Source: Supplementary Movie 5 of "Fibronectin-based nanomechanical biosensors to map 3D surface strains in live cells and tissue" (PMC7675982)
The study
The authors make a very thin, fluorescently labelled fibronectin mesh (NMBS), lay it on the surface of cells and tissues, and follow its deformation by live imaging to measure strain.

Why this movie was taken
It is the example region for a frequency analysis in which fluorescence intensity in a small fixed window is recorded over time and Fourier transformed. The mesh (Alexa-555 fibronectin; nominally 10 µm wide lines, 100 µm spacing) lies on a monolayer of human stem cell-derived cardiomyocytes (HES3 embryonic stem cells in the text; one legend says iPSC-derived). The movie is a single greyscale panel, a close-up of part of the mesh; it is most likely the mesh channel alone, with brightness showing labelled fibronectin and not calcium. The cells themselves are not labelled in this channel. Wide-field imaging, 20× objective; whether the cells were paced here is not stated. Printed scale bar 2 µm; no clock is printed and the frame interval is not given.

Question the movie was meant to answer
Does the mesh segment change position within the fixed window over time, and if so, with what timing?

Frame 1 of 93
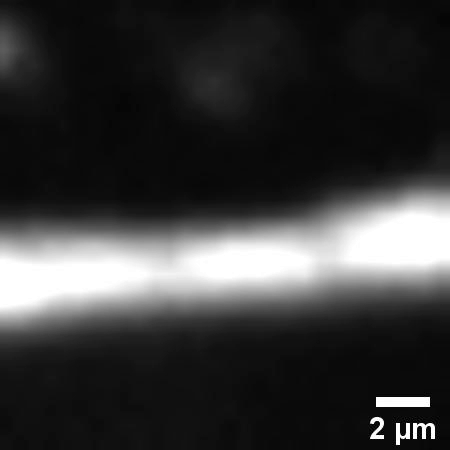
Beneath this strip, human stem cell-derived cardiomyocytes form a monolayer that cannot be seen here, because this channel shows the labelled fibronectin laid over it. In such cells generally, each action potential admits calcium, which triggers further release from internal stores; myosin then pulls on actin and the sarcomeres shorten, and calcium removal lets them relax. Gap junctions spread excitation and adherens junctions transmit force, so neighbours beat together. The fibronectin mesh probably grips the cell surface through integrins, and because it is so thin it should be carried along by the cells rather than restrain them. The experiment asks whether contraction moves this segment through a fixed window, and how regularly; brightness there would report fibronectin position, not calcium.

For now the mesh is a continuous, slightly tilted strand, roughly 4 µm across by the scale bar. That is narrower than the nominal 10 µm line, and the paper's wider calcium movie of the same sheet shows it as a thin link between broader lines, perhaps because the fibronectin narrowed or folded after release. Three dense stretches joined by dimmer bridges suggest uneven fibronectin thickness or folding, and give landmarks along the strand. The faint patches beside it lie close to small bright bodies in the calcium channel of that wider movie, so they are probably cell material rather than loose fibronectin. A single frame cannot show whether the cells are contracted or relaxed, so this position serves only as the reference, not as a known resting state.

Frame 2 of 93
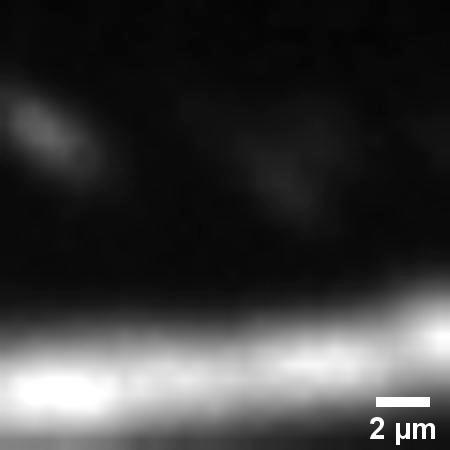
The cardiomyocyte sheet has probably been caught mid-beat, its sarcomeres shortening or relengthening and carrying the attached fibronectin sideways. Within one frame interval the middle dense stretch of the strand moves about 4.5 µm obliquely, roughly its own width, and the faint patches beside it move a similar distance the same way. Those patches therefore probably sit on the same moving surface, which makes loose floating debris less likely.

The shared shift means this small area is mostly being transported, perhaps pulled by stronger contraction elsewhere in the monolayer; any local stretch is too small to judge. The strand is broader and dimmer, and the patches are smeared along the direction of travel, which suggests tissue motion during the exposure, possibly with some defocus, and not loss of fibronectin.

Whether this is contraction or relaxation is still unknown. A stage or sample shift would look similar, so a repeated return would be the evidence for beating.

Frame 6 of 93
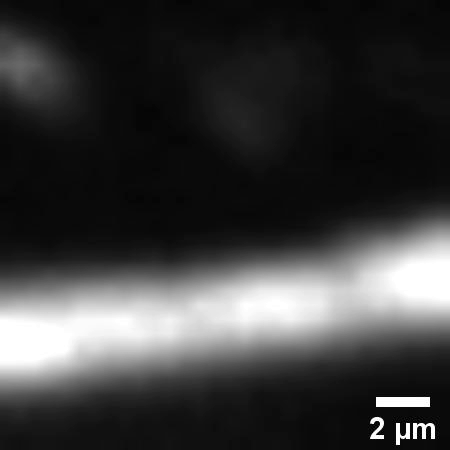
The cardiomyocyte sheet has very probably passed the peak of one contraction and is relaxing, as calcium removal frees myosin from actin and the stretched surroundings recoil. After frame 2, the attached fibronectin travelled another roughly 4.4 µm in about the same direction, until the strand had almost left the field, then barely moved for one interval. It reversed slowly at first, about 1.9 µm, then by some 5.5 µm in the latest interval. The strand now lies about 3 µm back past its frame 2 position, still about 1.5 µm short of the reference.

This out, hold and return sequence favours frame 1 being near rest and frame 2 being the contraction upstroke, and it makes a one-way stage or sample shift unlikely. Repetition is still needed to show rhythm. The faint patches kept roughly their spacing, so this area is mainly carried, but the strand comes back about 2.5° steeper than it started, a small local turn or shear on top of the transport. The strand's brightness recovers as it returns, so the fibronectin had moved, not been lost.

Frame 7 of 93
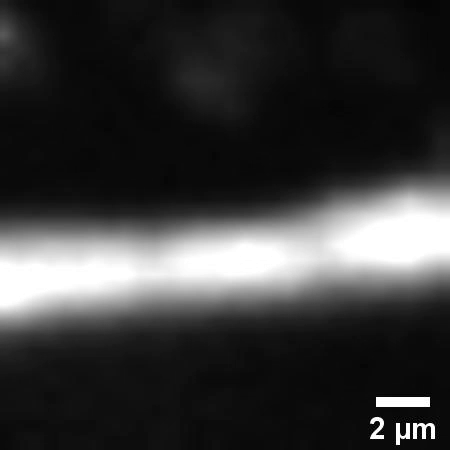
The cardiomyocyte sheet appears to be finishing its relaxation. The fibronectin strand travels back only about 2 µm in this interval, against roughly 5.5 µm in the one before. The return was therefore slow, then fast, and is now slowing. This would fit sarcomeres running out of active tension as calcium is cleared, with the remaining elastic recoil (titin within the cells, and stretched neighbours) weakening as the tissue nears its rest length. Adding up the displacements puts the strand close to its frame 1 position, supporting that position as near rest, although whether it stops here is not yet shown.

The strand is also narrower and its three dense stretches are distinct again, as expected if slower tissue motion smears it less, though refocusing could contribute. The faint patch beside it moves nearly as far in nearly the same direction, so this area is still mainly carried, while the strand loses about 2° of the extra tilt it had during the return. One excursion is almost complete; rhythm still needs a second.

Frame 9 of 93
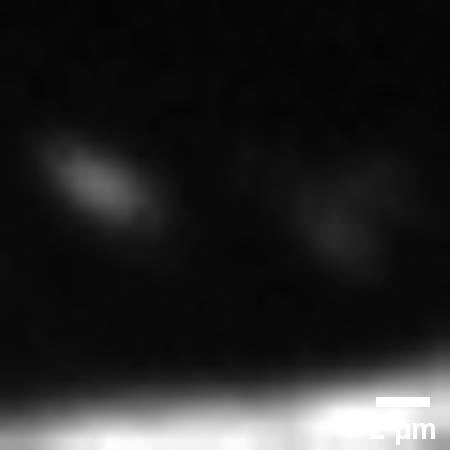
The cardiomyocyte sheet has very probably begun a second contraction, with a new action potential releasing calcium so that myosin again shortens the sarcomeres. The return ended first: the fibronectin strand shifted only about 0.7 µm, mostly along its own length, then in the latest interval swept roughly 6 to 7 µm obliquely, in much the same direction as the first outward stroke. The small first shift is probably the earliest pull from neighbouring cells. In the paper's wider calcium movie of the same recording, calcium around this site has already risen at that moment, and a mesh crossing roughly 180 µm away has covered about half of its own stroke.

The near-pause supports the frame 1 position as near rest, and the repeated departure is the first evidence of recurrence, strengthening beating over a chance stage shift. The two strokes start about seven frames apart, or 0.7 s by that movie's 0.1 s clock, but two onsets do not establish regularity.

The two faint patches travel together, so the area is still mainly carried. They are about 9.2 µm apart. The peak is not yet shown.

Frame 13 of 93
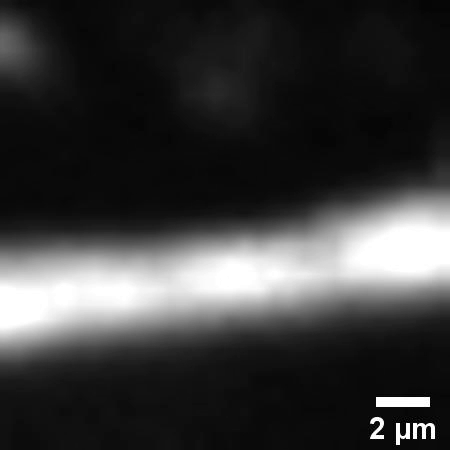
The cardiomyocyte sheet has completed the contraction begun at frame 9 and is well into relaxation. As measured from the patch beside it, the fibronectin surface travels about another 2 µm outward by frame 10, nearly holds for one interval (0.6 µm back), then returns by about 3 µm and 5 µm. The hold probably marks cross-bridge tension roughly balancing elastic pull from titin and stretched neighbours; the accelerating return fits that tension falling as calcium is cleared.

This strongly supports beating. Both beats show a brief outward stroke, a pause and a slower return, with total excursions near 9 µm and peaks about seven frames apart. The second upstroke and return are each slightly further along than seven frames earlier, so the period may be just under seven frames; two cycles cannot prove regularity.

The brighter patch is about as elongated during the hold as in motion, so its shape is mostly its own. A small local deformation now shows on top of the transport: the two patches are about 9.2 µm apart in the upstroke but 8.8 µm in the return, and the strand again comes back about 2.5° steeper than at frame 8.

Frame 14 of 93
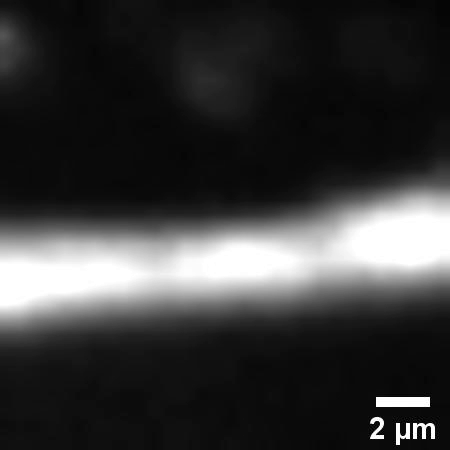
The cardiomyocyte sheet is reaching the end of its second relaxation. The faint patch beside the fibronectin strand creeps back only about 0.3 µm, and the strand 0.3 to 0.7 µm along its length, against roughly 5 µm in the interval before. By now calcium has probably been cleared enough that few cross-bridges still pull, and elastic recoil has little stretch left to restore, so the tissue settles near rest. The dense stretches of fibronectin sharpen again as the motion slows, much as they did at the end of the first beat.

Seven frames earlier the equivalent interval still carried about 2 µm of return. The second relaxation is therefore further along at the matching point, which supports a period slightly under seven frames, although a faster relaxation in this beat would look the same.

The strand's two ends move by different amounts, so its tilt falls from about 7° to 5°, as it did late in the first relaxation. The cells under the two ends therefore probably finish recoiling unevenly, a small local turn rather than pure transport.

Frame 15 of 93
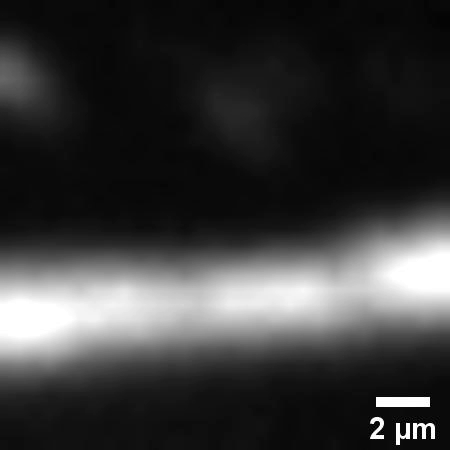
The cardiomyocyte sheet has very probably started its third contraction, with calcium release again letting myosin shorten the sarcomeres. The fibronectin strand and the faint patches beside it move together by about 1.6 to 1.8 µm obliquely, back in the outward direction, straight after the slow end of relaxation. The middle dense stretch dims, the strand broadens and the patches lengthen along the path. The exposure therefore probably caught tissue in motion, though slight defocus could add to this; fibronectin loss is not needed to explain it.

Seven frames earlier, at frame 8, the shift was only about 0.7 µm and mostly along the strand. The larger oblique step now fits the same early phase caught slightly later, again supporting a period just under seven frames. It also makes it likelier that the frame 8 shift was early pull rather than settling.

Rest was brief: the tissue stayed within about 0.4 µm of rest for two frames, 13 and 14, or at least 0.1 s by the wider movie's clock. The patches and strand share this movement, which is again mainly transport.

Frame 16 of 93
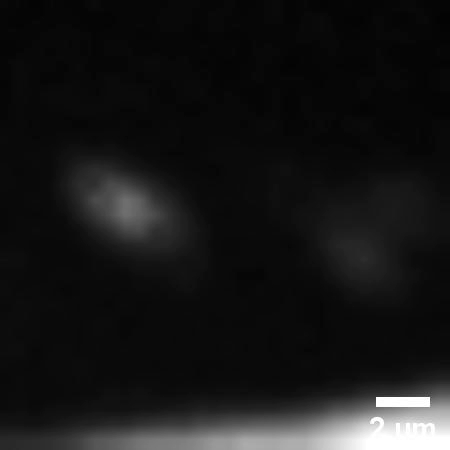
The cardiomyocyte sheet is in the main shortening stroke of its third beat, with calcium-activated myosin probably pulling hardest as force rises across the coupled cells. After the slow start at frame 15, both faint patches are carried about 6.5 µm obliquely outward, and the fibronectin strand goes with them until only its edge remains in the field. Its loss of signal there is displacement, not loss of fibronectin.

This is the third fast outward stroke, each about seven frames after the last and in a similar direction, so recurrence is now well supported. By summed steps, the tissue is roughly 8 µm out, near the earlier peaks of 8 to 9 µm and probably a little further along than at frame 9. That again fits a period just under seven frames, though this peak is not yet shown.

The patches keep similar spacing, but the brighter one was cut off by the field edge before, so small local strain cannot be excluded.

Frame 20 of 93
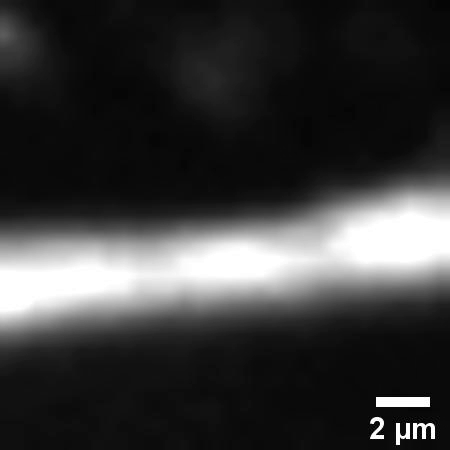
The cardiomyocyte sheet has passed the peak of its third contraction and is now relaxing, probably as calcium is pumped back into stores and cross-bridges detach. The patches beside the fibronectin strand creep about 0.8 µm further outward to a peak at frame 17, return about 1 µm, then travel about 4.2 µm back in each of the last two intervals. The strand re-enters with its dense stretches intact, so the mesh held onto the surface. It is probably close to rest, although slowing is not yet shown.

The turning point again comes seven frames after the last, but the return advances each beat: at matching frames, about 7.5, 9 and now 9.3 µm has been recovered. This strengthens a period slightly under seven frames, though progressively faster relaxation could contribute.

The brighter patch stays elongated at the turning point, confirming that much of its shape is intrinsic. Carriage dominates, but the small deformation recurs: the strand re-enters about 3.5° steeper than at frame 15, then loses nearly 2°, and the patches sit about 0.2 µm closer at the start of the return than in the upstroke.

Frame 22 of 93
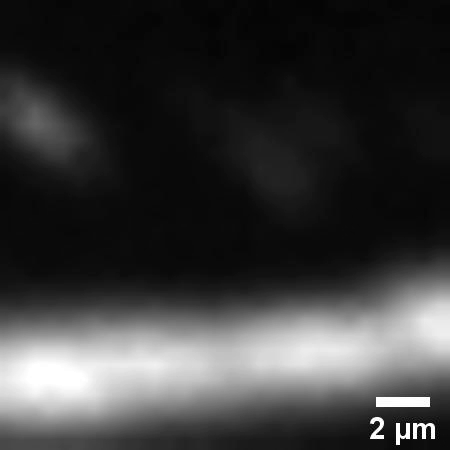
The cardiomyocyte sheet has relaxed from its third beat and is probably starting a fourth contraction, with fresh calcium release letting myosin shorten the sarcomeres. At frame 21 the fibronectin strand shifts only about 0.6 µm, mostly along its length and no longer back, so relaxation had essentially ended by frame 20. The strand and the faint patch nearest its middle are then carried about 3.5 to 4 µm obliquely outward. The strand broadens and dims as it moves, as expected if the exposure catches fast tissue.

At matching phases, seven frames apart, this early stroke has grown from about 1 to 1.7 to nearly 4 µm, so sampling probably catches each beat slightly later. The step now resembles frame 2's 4.5 µm; if those match, three beats fit roughly 20 frames, about 6.7 frames each. A changing upstroke speed could mimic some of this drift. The brighter patch enters from the field edge, so its spacing gives no reliable local strain.

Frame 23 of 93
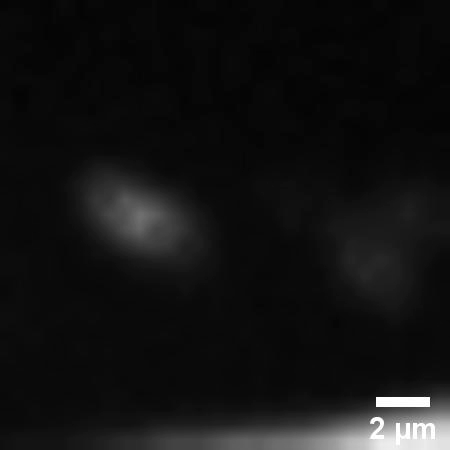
The cardiomyocyte sheet has completed most of the shortening stroke of its fourth beat, with calcium-activated myosin probably close to its greatest pull across the coupled cells. Both faint patches are carried about 5 µm further obliquely outward, and the fibronectin strand travels with them until only its edge remains in the field. Adding the previous step puts the tissue roughly 8.5 to 9 µm from rest, near the earlier peaks, although the turning point is not yet shown.

This upstroke is split between two intervals, about 3.5 to 4 µm and then 5 µm, whereas the second and third beats made most of theirs in one. The split closely resembles the first beat's 4.5 and 4.7 µm, supporting three beats in about 20 frames, or slightly more, and the gradual shift as sampling of a near-steady rhythm. Beat-to-beat variation in upstroke speed is still possible.

Patch spacing differs by only about 0.2 µm, within the blur, so carriage dominates and local strain stays unresolved.

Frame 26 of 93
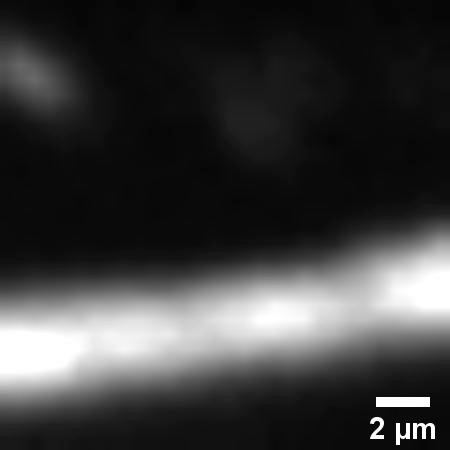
The cardiomyocyte sheet has turned from its fourth contraction into relaxation, as falling cytosolic calcium probably lets cross-bridges detach and titin and stretched neighbours recoil. Both faint patches creep only about 0.2 to 0.4 µm further outward to a peak near frame 24, which suggests active tension and elastic pull nearly balancing. They then return about 1.6 µm and, in the latest interval, about 5 µm. The fibronectin strand re-enters with its dense stretches in order, roughly 2 to 2.5 µm short of rest.

This near-hold, slow start and fast return closely match the first beat twenty frames earlier (about 1.9, then 5.5 µm). Upstroke and relaxation now both repeat at that spacing, with this return slightly behind, so three beats probably take 20 frames or a little more. That favours sampling of a near-steady rhythm over progressively faster relaxation, which alone would not explain the earlier upstrokes too.

The strand is again about 2.5° steeper on the return than on the way out at frame 22. That small local turn is now repeating with the beat.

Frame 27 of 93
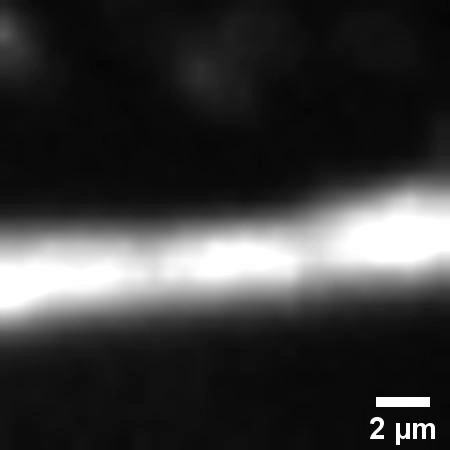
The cardiomyocyte sheet is nearing the end of relaxation from its fourth contraction, probably because little cross-bridge tension remains and the recoil of titin and stretched neighbours is weakening. The fibronectin strand travels back about 2.4 µm, roughly half the previous step, along the same oblique path, which brings it close to its rest position. Its dense stretches brighten and sharpen together, as expected if slower tissue smears the fibronectin less during exposure; some refocusing could add to this.

Twenty frames earlier, the same deceleration carried the strand about 2 µm. The whole sequence from upstroke to late relaxation has now recurred at that spacing, supporting three beats in about 20 frames. The slightly larger step would suit a return running a little behind, but the difference is within the blur.

The strand's middle and far dense stretches shift almost equally, so carriage still dominates over local strain. Whether the tissue has settled is not yet shown.

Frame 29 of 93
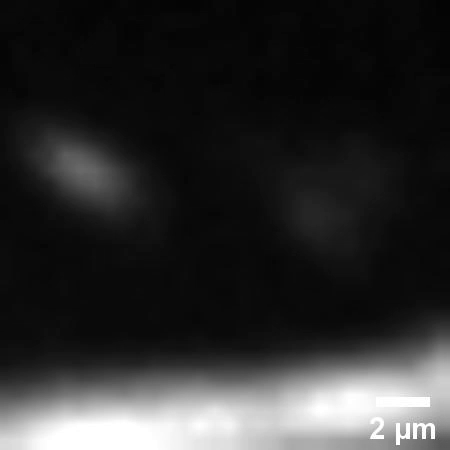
The cardiomyocyte sheet has ended its fourth relaxation and very probably begun a fifth contraction, as a new action potential releases calcium and myosin shortens the sarcomeres again. The fibronectin strand and the patch near its middle first shift only about 0.5 µm, mostly along the strand, then sweep roughly 6 µm obliquely outward in one interval. The tissue is thus about 6.5 µm from rest, short of the earlier peaks, and the turning point is not yet shown.

The same pair of steps occurred at frames 8 and 9, so the twenty-frame match now spans a full beat, supporting about 6.7 frames per beat, or 0.67 s by the wider movie's clock. The small along-strand shift has also recurred before several strokes, which makes it a feature of the beat, not jitter. It is probably early pull from other cells: in the wider movie calcium near the site has risen by then, and the same mesh crossing roughly 180 µm away has again made about half its stroke.

The strand's middle dense stretch and the nearby patch travel about equally, so carriage still dominates.

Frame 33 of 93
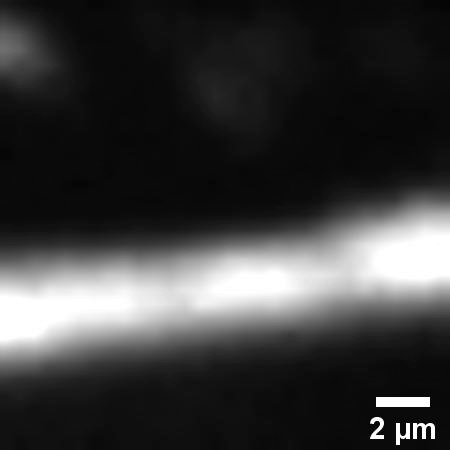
The cardiomyocyte sheet has passed the peak of its fifth contraction and is well into relaxation, probably as calcium clearance detaches cross-bridges and lets titin and stretched neighbours recoil. Both faint patches travel about 2.8 µm further outward to a peak at frame 30, hold nearly still for one interval (about 0.5 µm back), then return by about 2.4 µm and 5.6 µm. The fibronectin strand re-enters the field with its dense stretches intact and lies roughly 1 µm short of rest by summed steps, although slowing is not yet shown.

This turning point comes only six frames after the last, where earlier gaps were seven. A steady beat of about 6.7 frames predicts such an occasional shorter gap when sampled at whole frames. Frames 10 to 13 showed the same outward step, hold and accelerating return, so the twenty-frame match now extends through relaxation, with no clear change in beat shape.

The patches draw together from about 9.2 µm in the upstroke to 9.0 at the hold and 8.8 in the return, exactly as twenty frames earlier. This area therefore probably deforms locally by 3 to 4% as it is carried, although tilting of the surface out of focus could imitate part of that.

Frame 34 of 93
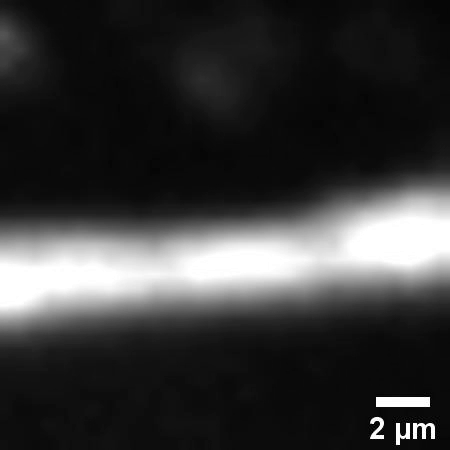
The cardiomyocyte sheet is finishing its fifth relaxation, probably with calcium largely cleared, few cross-bridges still pulling, and little elastic recoil left to come. The middle of the fibronectin strand and the nearby patch return only about 0.7 to 0.8 µm, against some 5.6 µm in the previous interval. This supplies the slowing not yet shown at frame 33 and closes the remaining 1 µm or so to rest. The strand narrows as the motion slows, as expected with less smear, though refocusing could help.

Frame 14, twenty frames earlier, had the same late creep of about 0.3 to 0.7 µm, so the match now reaches the end of relaxation.

The strand's tilt also lessens again, from about 7.3° to 5°, because one end moves about 1.1 µm and the other nearer 0.7 µm. The same change followed at this phase in earlier beats, so it is a real part of the beat. Uneven recoil or a slight turn of the tissue beneath would produce it.

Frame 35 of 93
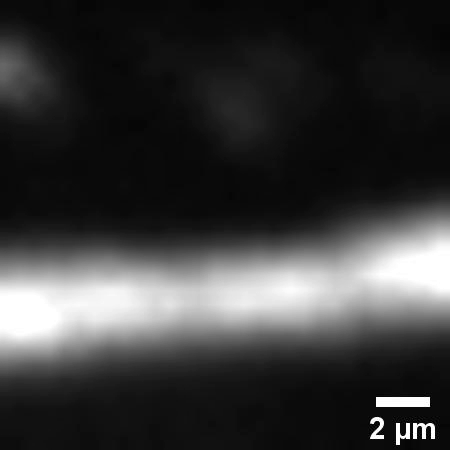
The cardiomyocyte sheet has very probably begun its sixth contraction, with new calcium release starting to engage myosin almost as soon as the last relaxation ended. The middle of the fibronectin strand and the faint patch nearest it move together by about 1.5 to 1.6 µm, obliquely in the outward direction, reversing the slow creep of frame 34. The strand broadens and its middle dense stretch dims, consistent with tissue moving during the exposure, though some defocus could contribute.

Frame 15 showed the same early step of about 1.6 to 1.8 µm after the same late creep, so the twenty-frame match now carries from one beat into the start of the next. The rhythm therefore looks close to steady, at about 6.7 frames per beat, or 1.5 beats per second by the clock of the wider movie of this recording. Regularity alone cannot tell spontaneous pacemaking from external pacing.

The strand's middle and far end shift slightly more than its near end, taking its tilt to about 4°, its lowest in the beat, as at frame 15. Carriage still dominates.

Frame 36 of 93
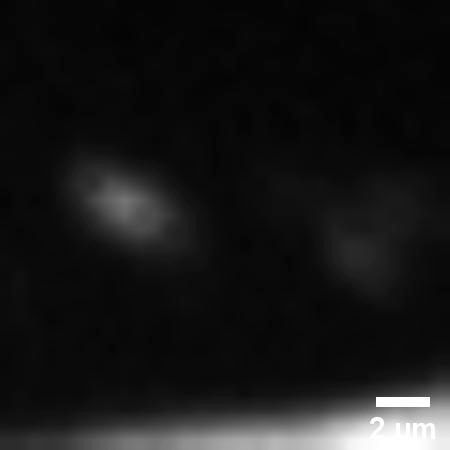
The cardiomyocyte sheet is in the main shortening stroke of its sixth beat. Calcium-activated myosin is probably developing force fastest now, as the coupled cells pull together after the slow start at frame 35. The faint patch near the strand's middle is carried about 6.5 to 7 µm obliquely outward, and the brighter patch moves a similar way. The fibronectin strand goes with them until only its edge remains in the field, so its lost signal is again displacement. Summed steps put the tissue roughly 8 to 8.5 µm from rest, near earlier peaks, although the turning point is not yet shown.

Frame 16 showed the same stroke, about 6.5 to 7 µm to a similar position, so the twenty-frame match now includes this second upstroke. Stroke size shows no clear decline across those three beats, which gives no sign of weakening contraction or of the mesh slipping.

The patches are again about 9.1 µm apart, as in earlier upstrokes and wider than in the returns, so the small local deformation repeats along with the transport.

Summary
Human stem cell-derived cardiomyocytes, unseen beneath the labelled fibronectin, very probably beat as a coupled sheet and carry the mesh with them. In such cells, calcium release lets myosin shorten the sarcomeres; calcium removal, with elastic recoil, then restores length. Frames 1 to 36 begin near rest and hold five complete excursions and a sixth upstroke. Main outward strokes appear at frames 2, 9, 16, 22–23, 29 and 36, with turning points near 3–4, 10, 17, 24 and 30. Each carries the fibronectin about 9 µm obliquely in about two intervals, nearly holds, then returns over about three and slows near rest (frames 7, 14, 27, 34). The beat continues to the end: 14 upstrokes in 93 frames, with sampled peaks between 9.2 and 9.5 µm. The strand re-enters with its dense stretches in order, so the mesh shows no sign of slipping or loss. The paper's wider movie with calcium imaging (Supplementary Movie 4) contains this same segment frame for frame, with a clock of 0.1 s per frame. Calcium there rises with every upstroke and falls through every hold and return.

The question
Yes, the segment changes position repeatedly. The strand crosses the field at frames 1, 13 and 20, but leaves almost entirely at peaks and late upstrokes, as at frames 10, 24 and 36. Beats last about 6.7 frames in the first 36 frames and 6.6 over the whole movie, or about 0.66 s and 1.5 beats per second by the wider movie's clock. Single intervals vary by only about 0.15 frame, near what this sampling can resolve. A faster rhythm hidden by sampling would need at least 8 beats per second, which is implausible for these cells. Brightness in a fixed window follows the rhythm but not displacement linearly: in a window near the resting strand its second harmonic is about two thirds of the fundamental, far more than in the displacement, so harmonics partly reflect the strand's profile. Pacing remains unknown.

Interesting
First, the tissue stays within about 0.5 µm of rest for roughly 0.15 s of each beat, after an upstroke of about 0.15 s and a return of about 0.25 s. It reaches the same rest position each time, so there is no mechanical sign of incomplete relaxation. Calcium in the wider movie, however, is still falling close to the next rise, so diastolic calcium may not be fully restored; that is a guess. Faster calcium imaging across several pacing rates would test it.

Second, a small shift along the strand precedes several strokes (frames 8, 21, 28). In the wider movie calcium near the site has largely risen in those frames, and a mesh crossing roughly 180 µm away has already made about half its stroke, so early pull by other cells is likelier than late settling. In other stem cell-derived cardiomyocyte sheets, contraction starts at several sites and need not follow the order of excitation [PMC7511828]. That movie takes its calcium images slightly after its mesh images, so finer timing is open; voltage imaging would settle it.

Third, this site moves about 9 µm, among the largest movements in the wider mesh, whose typical displacement is 3 to 4 µm and not all in one direction. That rules out simple sample motion. Mesh crossings on one side move much less and the gap to them shortens by about 4%, so contraction there probably pulls this site. Locally, the two patches are about 9.15 µm apart in upstrokes and 8.85 µm in returns, and the strand is steeper by 2 to 3° in returns. This deformation repeats beat after beat, although tilt out of focus could contribute. A sarcomere reporter with three-dimensional tracking would separate the two.

